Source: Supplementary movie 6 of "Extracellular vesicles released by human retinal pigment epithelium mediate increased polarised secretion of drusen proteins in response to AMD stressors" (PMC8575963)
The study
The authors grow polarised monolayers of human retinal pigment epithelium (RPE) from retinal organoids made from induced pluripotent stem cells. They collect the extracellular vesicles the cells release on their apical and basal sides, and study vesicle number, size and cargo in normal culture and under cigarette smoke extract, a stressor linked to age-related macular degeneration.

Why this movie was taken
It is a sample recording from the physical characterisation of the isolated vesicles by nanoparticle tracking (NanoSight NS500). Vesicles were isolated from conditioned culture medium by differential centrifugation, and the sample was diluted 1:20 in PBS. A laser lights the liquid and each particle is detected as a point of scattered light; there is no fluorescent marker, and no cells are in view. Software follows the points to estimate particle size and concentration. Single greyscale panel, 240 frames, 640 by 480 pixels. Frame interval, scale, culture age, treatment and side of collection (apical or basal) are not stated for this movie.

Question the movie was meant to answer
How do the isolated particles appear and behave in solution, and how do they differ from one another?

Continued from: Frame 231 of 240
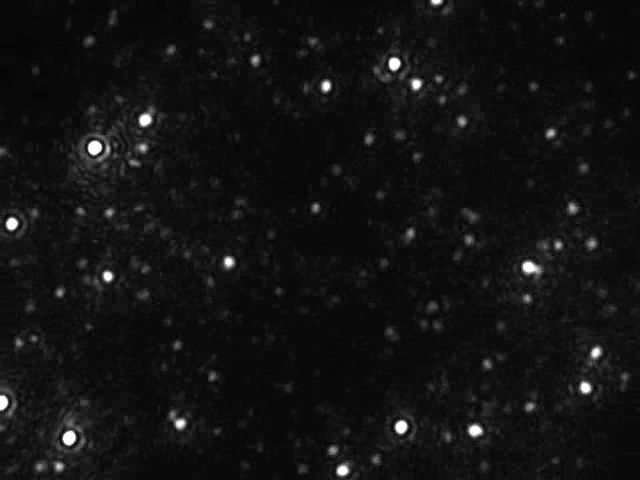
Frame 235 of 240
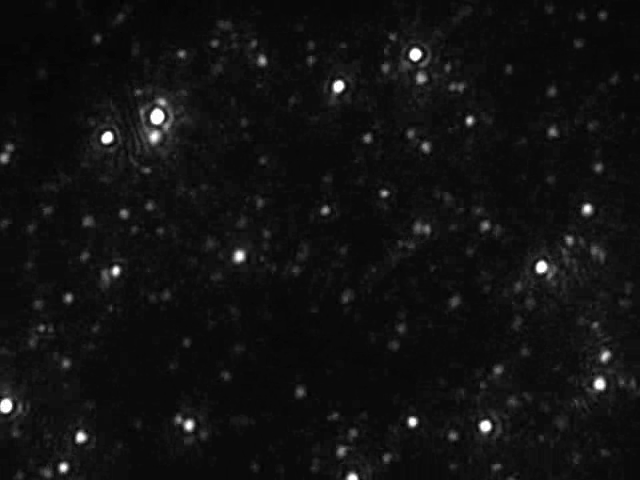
The vesicles keep drifting rightward, and their scattering still changes within a frame or two. Two mid-left particles dim together and brighten together at the end, and the lower-right pair briefly dims as one before recovering. These coincidences probably mean little: through this recording, brightness changes in particles this far apart are not correlated, and even close neighbours share them only weakly, so each flickers largely on its own. Dimming of the whole laser is unlikely, since the upper-left particles stay bright meanwhile. The lower-central particle, my usual steady reference, finally fades while a neighbour beside it brightens; it was not immune to fluctuation. A ringed particle near the upstream edge fades progressively over several frames, which could be movement out of the illuminated or focal layer or a slower flicker.

The two bright upper-middle particles remain distinct; the upper one advances further, so they are not rigidly joined, though whether they are the two that had merged is uncertain. The bright right-hand particle now looks single, leaving its suggested tumbling pair unproven.

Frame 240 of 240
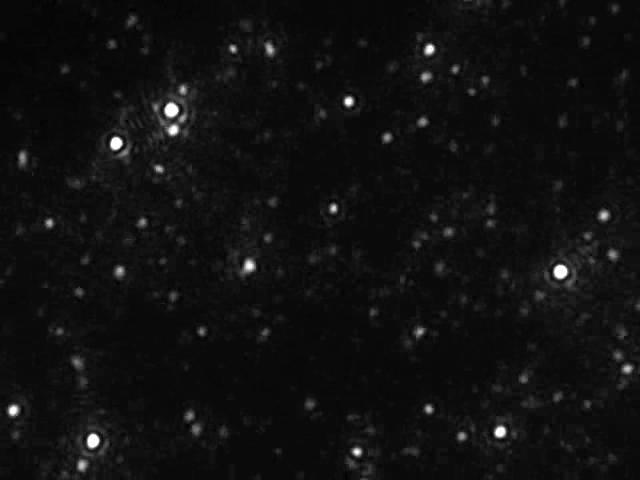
The vesicles end as they began, drifting rightward while each diffuses and flickers on its own, with no clear rupture or fusion. One mid-left particle nearly vanishes for about three frames, then returns bright slightly farther along its course. The ringed particle that had faded near the upstream edge probably reappears: a bright spot shows at frame 239 about where the drift should have carried it, so its fading was not a loss. In the lower-right pair, the lower particle is lost for a single frame, returns bright, then disappears again, leaving two modest spots. The one-frame loss fits tumbling or interference better than movement through focus.

The bright right-hand particle elongates twice but ends round and ringed, so either an asymmetric particle or an unresolved pair remains possible. The two upper-middle particles stay separate.

Across the movie, drift alone would carry a particle about three-quarters of the way across the field. The particles differ widely in scattering and path, but neither a single brightness nor raw displacement reveals size. Sizing needs drift-corrected tracks, and scatter alone cannot confirm that every particle is a vesicle.

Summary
Retinal pigment epithelium releases vesicles apically and basally. Here the isolated particles are passive in PBS: liquid flow carries them and water molecules jostle them. From frame 1 they were dispersed and very unequal, with a few strong scatterers among many faint ones. Shared rightward drift was clear by frame 11 and lasted to frame 240; at about 0.3% of the field width per frame it would carry a particle three-quarters of the way across. It was nearly uniform, and the spread between particles is about what random steps predict. Particles that outran others later lagged (frames 20–33 and 133–144), as expected. With drift subtracted, mean-square displacement grew about fifteen-fold over a sixteen-fold longer time, equally along and across the flow: Brownian motion. Particles entered upstream, left downstream, and some moved slowly into view, such as one at left in frames 111–133. Most apparent pairs dissolved, including the lower-left pair by frame 60. Two upper-middle particles merged into one spot by frame 213; a bright particle stood apart from it by frame 231, but may not have been the same partner. Flicker ran throughout: in about one frame-to-frame step in eight, a bright particle's scattering doubled or halved. I saw no clear rupture, budding or fusion.

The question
The movie answers this partly. The particles appear as separate points, the brightest ringed by diffraction, and behave as a drifting, diffusing suspension. They differ in scattering strength (frames 1, 60, 144, 213 and 240), in path (frames 144–155) and in stability: the lower-central particle stayed bright across frames 203–226 while others flickered. They differ much less in mobility: the faintest tracked particles diffuse only about a quarter faster than the brightest. Scattering from small particles rises with the sixth power of radius [PMC8023330], so a wide brightness range can hide a narrow size range; depth, orientation, interference and composition also change brightness. Neither brightness nor raw displacement gives size, and without scale or frame interval the movie cannot give diameters. Nor can it give concentration, identify vesicles or their apical or basal origin, or show an effect of smoke extract.

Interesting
First, some particles blink within one or two frames while barely moving (frames 109–124, 138–143, 178–180 and 203–240). A particle's step per frame is only about a third of its blurred width, so diffusion through focus is too slow. They may be asymmetric vesicles, small aggregates or unresolved neighbours whose scattered light interferes; fringes between bright neighbours (frames 181–184 and 226) show that interference occurs. At usual video rates I would expect a 100-nm particle's tumbling to average out within a frame, so visible tumbling would need larger particles. I am moderately confident that rupture is not the cause. Cryo-electron microscopy and polarisation-resolved scattering would test shape; further dilution would reduce chance overlap.

Second, a few particles stay close while rearranging: the left-hand doublet in frames 1–18, and a second bright particle near it with a faint companion in frames 45–95. Loose tethering, perhaps by surface proteins or by clumping during centrifugation, is possible, but confidence is low. Both pairs were lost or separated, companions were replaced, and the steps of close neighbours are barely correlated. Pair lifetimes could be compared with simulated independent diffusion, across dilutions and gentler isolation.

Third, faint particles outnumber strong scatterers in every frame. They could be small vesicles, lipoproteins (which this epithelium secretes [PMC10803575]), protein aggregates or defocused larger particles; their identity is unknown. Membrane dye with tetraspanin labelling, detergent treatment, apolipoprotein B depletion and unconditioned-medium controls would help separate them.

